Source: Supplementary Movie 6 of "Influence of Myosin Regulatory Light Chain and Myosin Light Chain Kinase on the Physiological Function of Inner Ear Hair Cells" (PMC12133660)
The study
The authors apply inhibitors of non-muscle myosin II or myosin light chain kinase (MLCK) to hair cells of the bullfrog saccule, an inner ear organ, and test stiffness, spontaneous movement and transduction of the hair bundles. They also test hearing in mice.

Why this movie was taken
It is the last of three (Movies 4 to 6) filmed before, during and after treatment with 2 µM MLCK inhibitor peptide 18; this one is 15 min after washout, as the printed label says. The saccule is dissected, its otolithic membrane removed, and mounted between artificial perilymph (below) and endolymph (above). No stimulus is described for these recordings. Single panel, greyscale, upright light microscope with a 60X water-immersion lens and high-speed camera; no fluorescent marker is described. Scan rate 1000 frames per second, stated duration 8 s; the file has 2400 frames. No clock or scale bar; the bundle's tall edge is not marked.

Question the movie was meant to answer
After the inhibitor is washed out, does the hair bundle move by itself, and if so, in what way?

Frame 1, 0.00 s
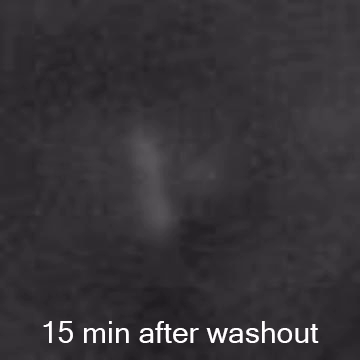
A single hair bundle stands on the apical surface of a bullfrog saccular hair cell, its otolithic membrane removed so that it is free to move. The bright elongated band is most likely the tallest row of stereocilia seen from above, bright because stereocilia pipe light along their length; the fainter round patch beside it is very probably the kinociliary bulb, which has this look and place in top views of this organ (PMC3313926). The kinocilium stands at the tall edge, so deflection toward the patch should be excitatory.

In other work on this organ, stereocilia joined by tip links pull on transduction channels. Channel gating makes the bundle mechanically unstable, while calcium-dependent adaptation, probably driven by myosin-1c motors, keeps resetting tip-link tension. With endolymph above and perilymph below, this interplay can drive spontaneous oscillation without any stimulus.

MLCK phosphorylates myosin regulatory light chain and so activates non-muscle myosin II, which might set tension in the apical actin that anchors the stereocilia. Peptide 18 tests whether that activity matters for bundle motion, and this recording, 15 min after washout, asks whether the bundle moves now.

The bundle appears as one coherent, unsplayed band, so it looks grossly intact. One frame fixes only its starting position; it cannot show whether the bundle is oscillating or quiet.

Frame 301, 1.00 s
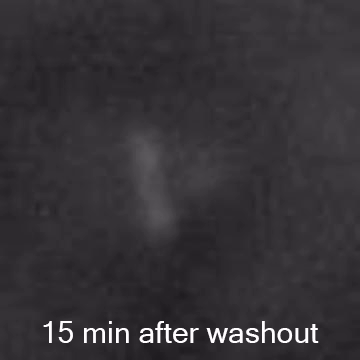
The hair bundle is moving by itself: it swings toward the kinociliary bulb and back again and again, although no stimulus is described. It starts on the bulb side, falls away by about 0.1 s, and swings back near 0.27, 0.61 and 0.95 s, so it is again on the bulb side at 1.00 s. Each swing covers only about a tenth of the band's optical width, so it is easily lost in the blur of single frames.

The two ends of the band move together and the bulb moves with them by nearly the same amount, while the surrounding tissue hardly moves. This is what linked stereocilia pivoting at their bases as a unit would do, and it argues against movement of the whole preparation. Since deflection toward the kinocilium opens transduction channels in this organ (PMC3591416), the bulb-side position is probably the one with most channels open; channel state itself is not seen.

The swings recur about three times per second of movie time. Frog saccular bundles elsewhere usually oscillate at 10 to 80 Hz with amplitudes of 20 to 100 nm (PMC3313926), so this cell is slow or the clip is slowed; without a clock or scale bar I cannot say which. Spontaneous motion is therefore present after peptide 18 washout.

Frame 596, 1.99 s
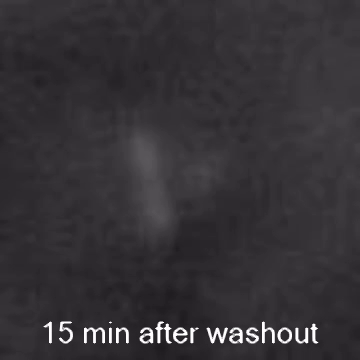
The hair bundle keeps oscillating, with three more swings toward the kinociliary bulb at about 1.25, 1.57 and 1.87 s and returns at about 1.08, 1.41 and 1.73 s. It begins and ends this interval on the bulb side, which is why its two end points look alike; the unchanged position is a coincidence of phase and not stillness. It spends roughly half of the time on each side.

The swing toward the bulb is abrupt and mostly over within a few hundredths of a second, whereas after each return the bundle goes on creeping away from the bulb for about a tenth of a second before the next swing. This fast and slow pattern is what a relaxation oscillator gives. The likely reading from other work is that channels opening together let the bundle jump toward the kinocilium, motors then slip as calcium enters, the channels close and the bundle falls back, and the motors climb again and pull it further the same way until the channels reopen. The frames show only the movement, so channels and motors are inferred.

The centre about which the bundle swings has not drifted over two seconds of movie time, so the forces that set its mean position stay balanced from cycle to cycle.

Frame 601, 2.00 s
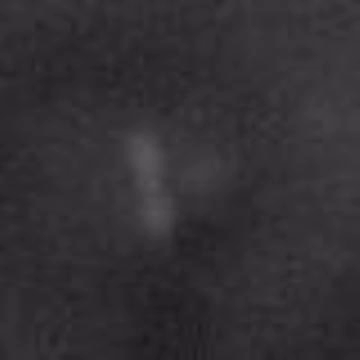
The hair bundle is caught in a return stroke: just before this step it is still on the kinociliary-bulb side, and by 2.00 s it has moved away from the bulb to about the middle of its range. The fall takes no more than a few hundredths of a second, which fits transduction channels closing together and tip-link tension pulling the stereocilia back toward the short edge. That cause is inferred from other work on this organ; the movement itself is only about a tenth of the band's width and close to the noise of a single pair of frames, but it takes its place in the repeating cycle.

The stereocilia remain in one coherent band. The bundle looks slightly more beaded along its length here, but the whole image was re-encoded as the printed label disappeared, so I do not read this as stereocilia separating.

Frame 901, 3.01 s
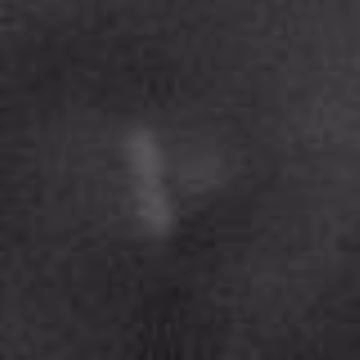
The hair bundle continues its spontaneous cycle. It first stays on the side away from the kinociliary bulb until about 2.15 s, still creeping that way, and then swings toward the bulb at about 2.19, 2.48 and 2.81 s, returning at about 2.27, 2.67 and 2.96 s. At 3.01 s it is again on the side away from the bulb, probably with most channels closed and the adaptation motors rebuilding tip-link tension.

The stays on the bulb side differ in length: the first is brief and the next two are about twice as long. A variable dwell time of this kind is expected if random channel gating and thermal motion decide when the bundle leaves each position. The size of the swings does not change, and both ends of the band still move together, so the stereocilia stay coupled.

The beading seen at 2.00 s is gone in the next moments, which supports reading it as an image artefact rather than stereocilia separating.

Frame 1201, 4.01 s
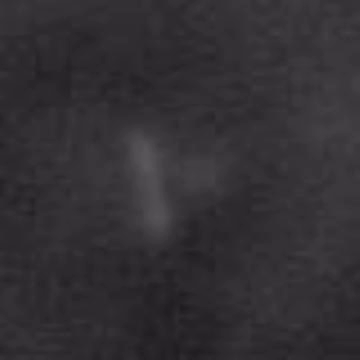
The hair bundle goes on oscillating at about the same rate and size, with swings toward the kinociliary bulb at about 3.11, 3.40 and 3.71 s and returns at about 3.21, 3.55 and 3.89 s. It is on the side away from the bulb at both 3.01 and 4.01 s, which again makes the end points look still. The rhythm has now held for four seconds of movie time, so it is a sustained activity of the cell and not a brief disturbance after the solution change.

Both ends of the band move together in every swing and by the same amount, as linked stereocilia pivoting as a unit would. Thermal jitter alone is an unlikely cause, because it would cluster around one position, whereas this bundle dwells at two preferred positions and switches between them. Something in the cell must therefore keep supplying energy, probably the myosin-based adaptation motors.

The bundle looks slightly slimmer at 4.01 s than at 3.01 s, but its apparent width changes irregularly from moment to moment, so I do not read this as stereocilia drawing closer.

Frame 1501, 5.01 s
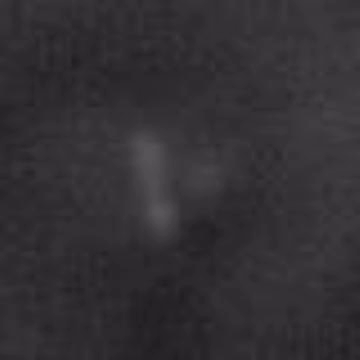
The hair bundle swings toward the kinociliary bulb more often in this interval and less regularly. It moves that way five times, at about 4.04, 4.22, 4.43, 4.72 and 4.95 s, against three in each earlier second. The first of these is weak, and some of the returns are incomplete: after about 4.8 s the bundle sinks only part of the way from the bulb before it swings toward it again. At 5.01 s it is on the bulb side, so the displacement seen there is one phase of the continuing cycle.

An incomplete return followed by an early swing suggests that channels reopened before the adaptation motors had finished restoring tip-link tension. Random gating and thermal noise could do this near the edge of instability, without any lasting change in the cell; some of the weaker swings may also be measurement noise. The centre of the motion does not shift lastingly.

The bulb follows the band closely, which supports its identity as the kinociliary bulb attached to the tall edge. The brighter knob at the lower end is no more than a passing change of image texture.

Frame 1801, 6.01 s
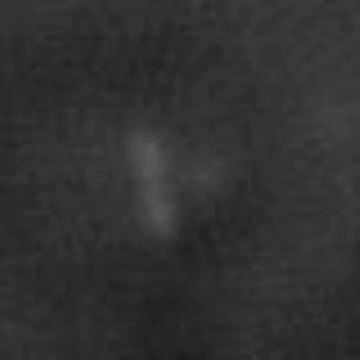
The hair bundle completes several more swings. It leaves the bulb side at about 5.11 s, moves fully away by 5.2 s, and swings back at about 5.25, 5.40, 5.75 and 5.95 s, with returns between them, so that it is again on the bulb side at 6.01 s. The return at about 5.33 s is short and shallow, while the one near 5.6 to 5.7 s is full and longer. The cycle has thus stayed irregular after the faster swings of the previous second, but its full range has come back.

Both ends of the band, and the kinociliary bulb beside it, move the same way each time, while the surrounding tissue hardly moves. Movement of the bulb with the band is therefore not a sign of image drift; it is what a bulb linked to the tallest stereocilia should do. Transduction channels and adaptation motors remain the likely drivers, and the irregular timing probably reflects the noise under which they work.

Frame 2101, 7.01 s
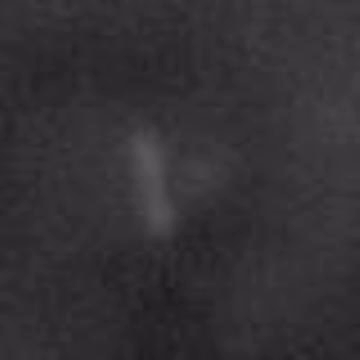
The hair bundle keeps oscillating between its two positions. It swings toward the kinociliary bulb at about 6.20, 6.44, 6.77 and 6.97 s, returning at about 6.12, 6.28, 6.55 and 6.83 s, and is on the bulb side at 7.01 s. Between about 6.55 and 6.73 s it makes one of its longer stays on the side away from the bulb, creeping further away throughout, before it jumps back. Slow creep followed by a fast jump is the expected order if adaptation motors gradually raise tip-link tension until the channels open together.

The upper and lower ends of the band still move together, so there is no sign that coupling among the stereocilia is failing. The bulb-side positions near 5, 6 and 7 s are separate phases of a much faster cycle, with about four swings in this second; they do not mark a once-per-second rhythm.

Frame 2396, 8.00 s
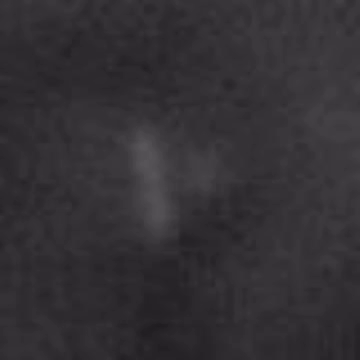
The hair bundle is still oscillating when the recording ends. It leaves the bulb side at about 7.17 s and makes another long stay away from the kinociliary bulb until about 7.4 s, then swings toward the bulb at about 7.43, 7.59 and 7.91 s, and finishes on the bulb side. Only a brief, partial return separates the swings at 7.43 and 7.59 s.

Over the whole recording the bundle makes about 28 swings, on average one every 0.28 s of movie time, with intervals that vary from about 0.15 to 0.45 s. The swings keep their size, their centre does not drift, and both ends and the bulb move together throughout, so the bundle stays mechanically intact. The fast jumps, slow creep and two preferred positions are those of a relaxation oscillator driven by channel gating and adaptation.

Against the companion recordings, the change is clear. The bundle filmed during peptide 18 is nearly motionless, whereas before treatment it swings by about the same amount as here, only more regularly. Spontaneous oscillation has therefore come back 15 min after washout, in amplitude if not fully in regularity, so the inhibitor's effect on this bundle is at least largely reversible.

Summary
Stereocilia on a frog saccular hair cell pivot at their bases while tip links pull on transduction channels. In other work on this organ, channel gating and calcium-dependent adaptation, probably by myosin-1c, can make the bundle oscillate unstimulated. MLCK activates non-muscle myosin II, which might tune tension in the apical actin anchoring the stereocilia; peptide 18 blocks that step.

Here, 15 min after washout, the bundle oscillates from 0 to 8 s. The bright band, probably the tallest row of stereocilia, swings toward the neighbouring kinociliary bulb and back about 28 times, by about a tenth of its optical width, with one swing every 0.28 s of movie time on average. The jump toward the bulb is fast; after the return the bundle creeps further away until the next jump. Both ends and the bulb move together while the surrounding tissue hardly moves, so the stereocilia pivot as one coupled unit. The centre of the motion does not drift, so the forces setting it stay balanced on average.

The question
Yes, the bundle moves by itself after washout. It alternates between two preferred positions, spending about half of its time on each side, with fast and slow phases as expected of a relaxation oscillator. The bundle is near its bulb side at 0.00, 1.00, 5.01, 6.01, 7.01 and 8.00 s and away from it at 3.01 and 4.01 s, so widely spaced frames can make it look still. In Movie 5, filmed during peptide 18, the bundle is almost motionless; in Movie 4, before treatment, it swings by about the same amount as here. The loss of oscillation is therefore reversible for this bundle. As played, the rate is about 3.5 per second, below the 10 to 80 Hz usual for this organ (PMC3313926); the movie has no clock, so the true rate is unsure. One bundle cannot show how general the recovery is, and the movement does not show which molecule was affected.

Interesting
First, the rhythm has returned less regularly than before treatment: intervals vary by about a quarter of their mean here and by about a tenth in Movie 4, although the swings are equally large. Recovery of apical tension or adaptation may be incomplete, so that noise times the jumps; the dimmer, noisier recording could add to the difference. Confidence is moderate that irregularity is real, low on cause. Filming the same bundle later in washout would show whether regularity returns.

Second, the bundle keeps an intact, coherent outline while silent in Movie 5 as well as while oscillating here. Peptide 18 may therefore move the bundle out of its unstable working range without damaging its links. Whether it acts through myosin II tension, or off target on the adaptation machinery, is a guess. Confidence is low. Stiffness and transduction current measured during the silence, and a control peptide, would separate these.

Third, the kinociliary bulb moves with the band, at the same moment and by nearly the same amount. This makes jumps toward the bulb excitatory, probably channel opening. Confidence is fairly high for direction, moderate for channel opening. Blocking channels with gentamicin, which abolishes oscillation in this organ (PMC3313926), or imaging stereociliary calcium during the jumps, would test it.

